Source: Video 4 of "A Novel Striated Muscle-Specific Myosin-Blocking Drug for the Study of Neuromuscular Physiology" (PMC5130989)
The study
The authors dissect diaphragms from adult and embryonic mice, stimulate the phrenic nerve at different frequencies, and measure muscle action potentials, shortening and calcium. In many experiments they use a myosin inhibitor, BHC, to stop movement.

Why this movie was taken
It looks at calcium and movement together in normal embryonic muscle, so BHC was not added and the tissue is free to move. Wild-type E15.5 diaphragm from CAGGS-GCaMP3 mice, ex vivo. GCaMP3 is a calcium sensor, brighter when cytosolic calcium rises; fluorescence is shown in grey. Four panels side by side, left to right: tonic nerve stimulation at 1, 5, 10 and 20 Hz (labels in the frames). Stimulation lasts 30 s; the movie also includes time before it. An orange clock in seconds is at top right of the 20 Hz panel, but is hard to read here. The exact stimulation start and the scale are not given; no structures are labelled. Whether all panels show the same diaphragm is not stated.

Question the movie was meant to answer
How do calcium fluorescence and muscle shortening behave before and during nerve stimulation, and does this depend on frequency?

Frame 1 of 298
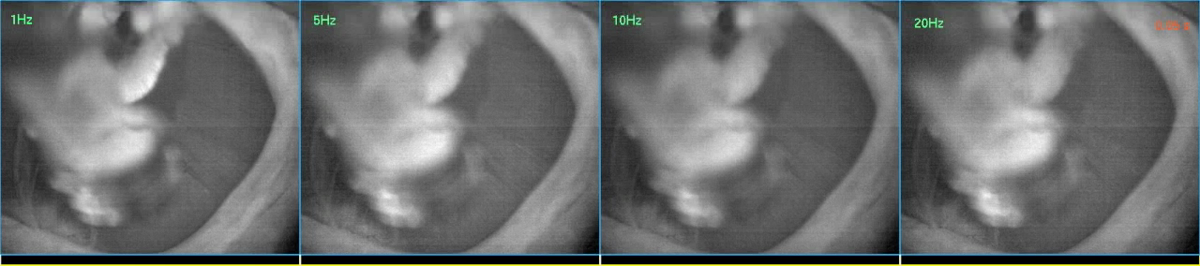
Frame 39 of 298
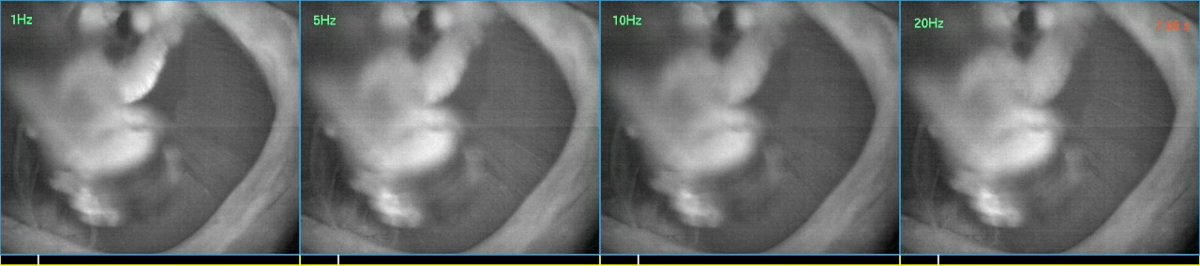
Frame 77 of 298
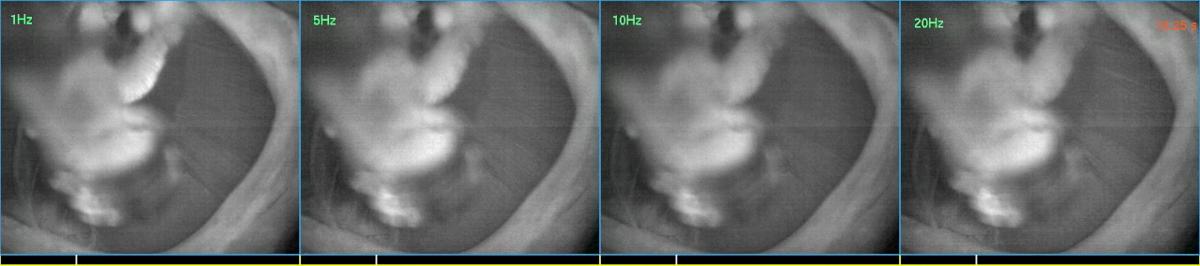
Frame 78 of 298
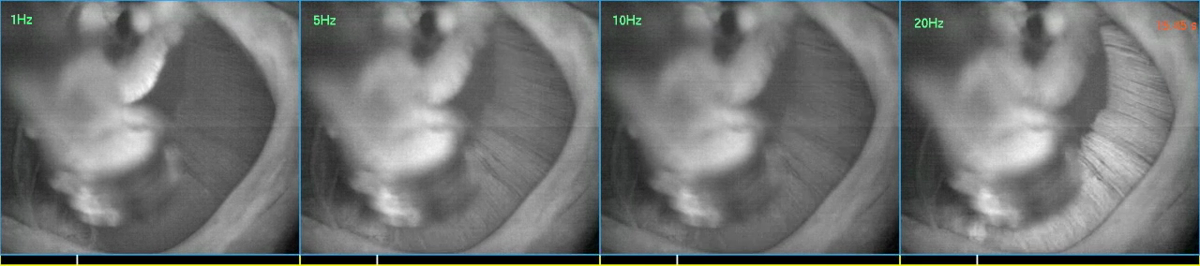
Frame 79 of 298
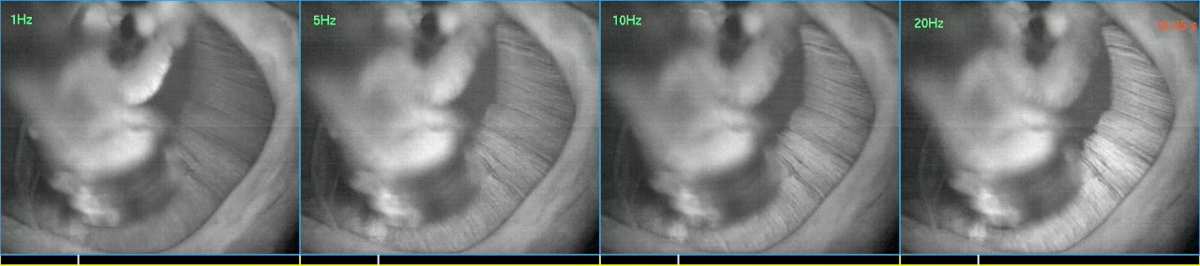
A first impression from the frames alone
Spontaneous discharges light up compact, sharply edged bundles of adjacent myotubes. Seen: at frame 26 one contiguous band of parallel fibres brightens from tendon to rim while its neighbours stay dark. Known: an adult motor unit's fibres are usually interspersed with those of others, and embryonic myotubes can be electrically coupled. Inference: a compact active block suggests either a spatially clustered early motor unit or a gap-junction-coupled cluster started by one fibre or synapse. The post-1 Hz event visibly jerks the midline tissue, so such events have mechanical effect without nerve stimulation.

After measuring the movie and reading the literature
Resting embryonic diaphragm fires in compact fibre bands
Without nerve stimulation, bands of neighbouring fibres in what looks like one embryonic mouse diaphragm briefly light up with calcium (six clear events); the authors' video legend already reports such bands, and what remains new is their measured shape and one clear case that began as a thin strip and widened a fifth of a second later.

The deciding experiments, blockers and single-axon stimulation, cannot be run from a movie. What follows is therefore about what fires, not why.

An E15.5 diaphragm in a dish, its phrenic nerve cut, is not silent. In the 20 Hz recording, some 10 s before stimulation, a block of parallel fibres brightens and fades within a second while its neighbours stay dark. The tissue does not move and the signal is about 30 times the noise. The first reader saw something real.

Two detectors find six clear events outside stimulation: five before it, in three of four recordings, and one about 9 s after the 1 Hz train. All six are bands or strips along the fibres. The recordings align so closely that they are probably one diaphragm, so this describes one muscle.

Are the bands compact? The post-train event is the best case: it reaches 0.93 of the nerve-evoked response in the same recording, and its dark seam follows fixed tissue texture (r = 0.91), so most fibres there probably fired. I claim that for this event only. Two other bands reach or exceed the evoked size (1.25 and 1.33) but do not follow the texture, and three reach just 0.35-0.58. Scattered silent fibres are not excluded in those. Likewise, only the post-train event tugged the midline, among the four checked.

One feature was missed. At frame 25 only a thin strip is lit; at frame 26 the rest of the block joins. This is clear in one of six events. A second shifts sideways, two are too faint to call, and two are complete at once. Spread between coupled myotubes would look like this, but so would neighbouring axons firing in turn. A narrow strip firing alone inside the same territory, though weaker, argues against obligatory coupling.

The source paper already reports the main observation. The Video 4 legend notes spontaneous bands before stimulation and blames transmitter release after nerve severance. It says all conditions; I find three of four. Figures 6 and 7 and the supplementary figure do not show these bands. The adult movie has none, but differs in age, drug and magnification. A review describes fetal receptors letting miniature events trigger contraction, a further possible contributor.

Verdict: observation right; compactness well supported in one event and plausible in others; motor unit versus coupled cluster untested, with axonal or terminal discharge likeliest. Left as new are the measurements and a single clear case of stepwise widening. Faster unstimulated recordings with tetrodotoxin, nicotinic and gap-junction blockers would separate the rivals.

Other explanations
1. Electrical coupling between myotubes, spreading from a starter fibre. About 20%. For: widening at f25-26 and a sideways shift at f30-31. Against: only 1 of 6 clear; sharp final edge; strip f52 lies inside the f26 territory (100% by area) and recruited nobody, though at half amplitude; coupling is expected to be faster than 0.2 s.
2. Neighbouring axons of one branch firing in turn. About 12%. Fits f25-26 equally well; untestable here.
3. Single-fibre events triggered by miniature endplate potentials. About 5%, mainly for the 3.5 px f52 strip; a review describes this in neonatal muscle. Does not by itself explain wide synchronous bands.
4. Mechanical or electrode disturbance. About 2%. No field shift at f25. Against dismissal: upper-muscle events in three recordings begin at f30-34, a coincidence in clock time I noticed afterwards and cannot explain.
5. Display, compression or drift artefact. Under 1% for the six events; two independent detectors agree.

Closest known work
NEAREST: PMC5130989 (source; opened in passages): the same bands in the same movie with an explanation. Left as new: measured widths and completeness, one clear stepwise widening, one event after the train.
PMC7506097 (opened in passages): review; miniature currents trigger spontaneous contractions of neonatal rat fibres through fetal receptors (citing Jaramillo 1988), and developing motor neurons are gap-junction coupled. Differs: no maps of active bands.
PMC3031568 (opened in passages): embryos with silenced receptors lack spontaneous movement; multi-component endplate potentials at E19. Differs: no band imaging found.
PMC5798932, PMC9535682, PMC4112781 (opened in passages): no comparable result found.
Ten searches, titles and abstracts of open papers only, found no map of such bands in embryonic diaphragm.

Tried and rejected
Narrowed after recheck: my earlier statement that most fibres in a band fire now applies to f276 only. Rejected: motion or brightness artefact for f25; two silent gaps inside f276, since the seam is mostly fixed texture. Not established: one fixed territory reused across recordings. 75% of the 10 Hz f35 area lies in the 20 Hz f31 area, but the profiles disagree (r 0.08, best 0.44 with shift); 5 Hz f33 lies mostly beside them. Not counted: faint widening at 5 Hz f32 and 10 Hz f34, which partial exposure or frame blending could give; strips at 10 Hz f273 and f295. Set aside: Video 3 Vamp2 mutants as a negative control, because compression pulses and global shifts dominate. The negative-filter hits in a check fall only in event frames, as the dark flanks of bright bands would give. The first script failed on a missing module.

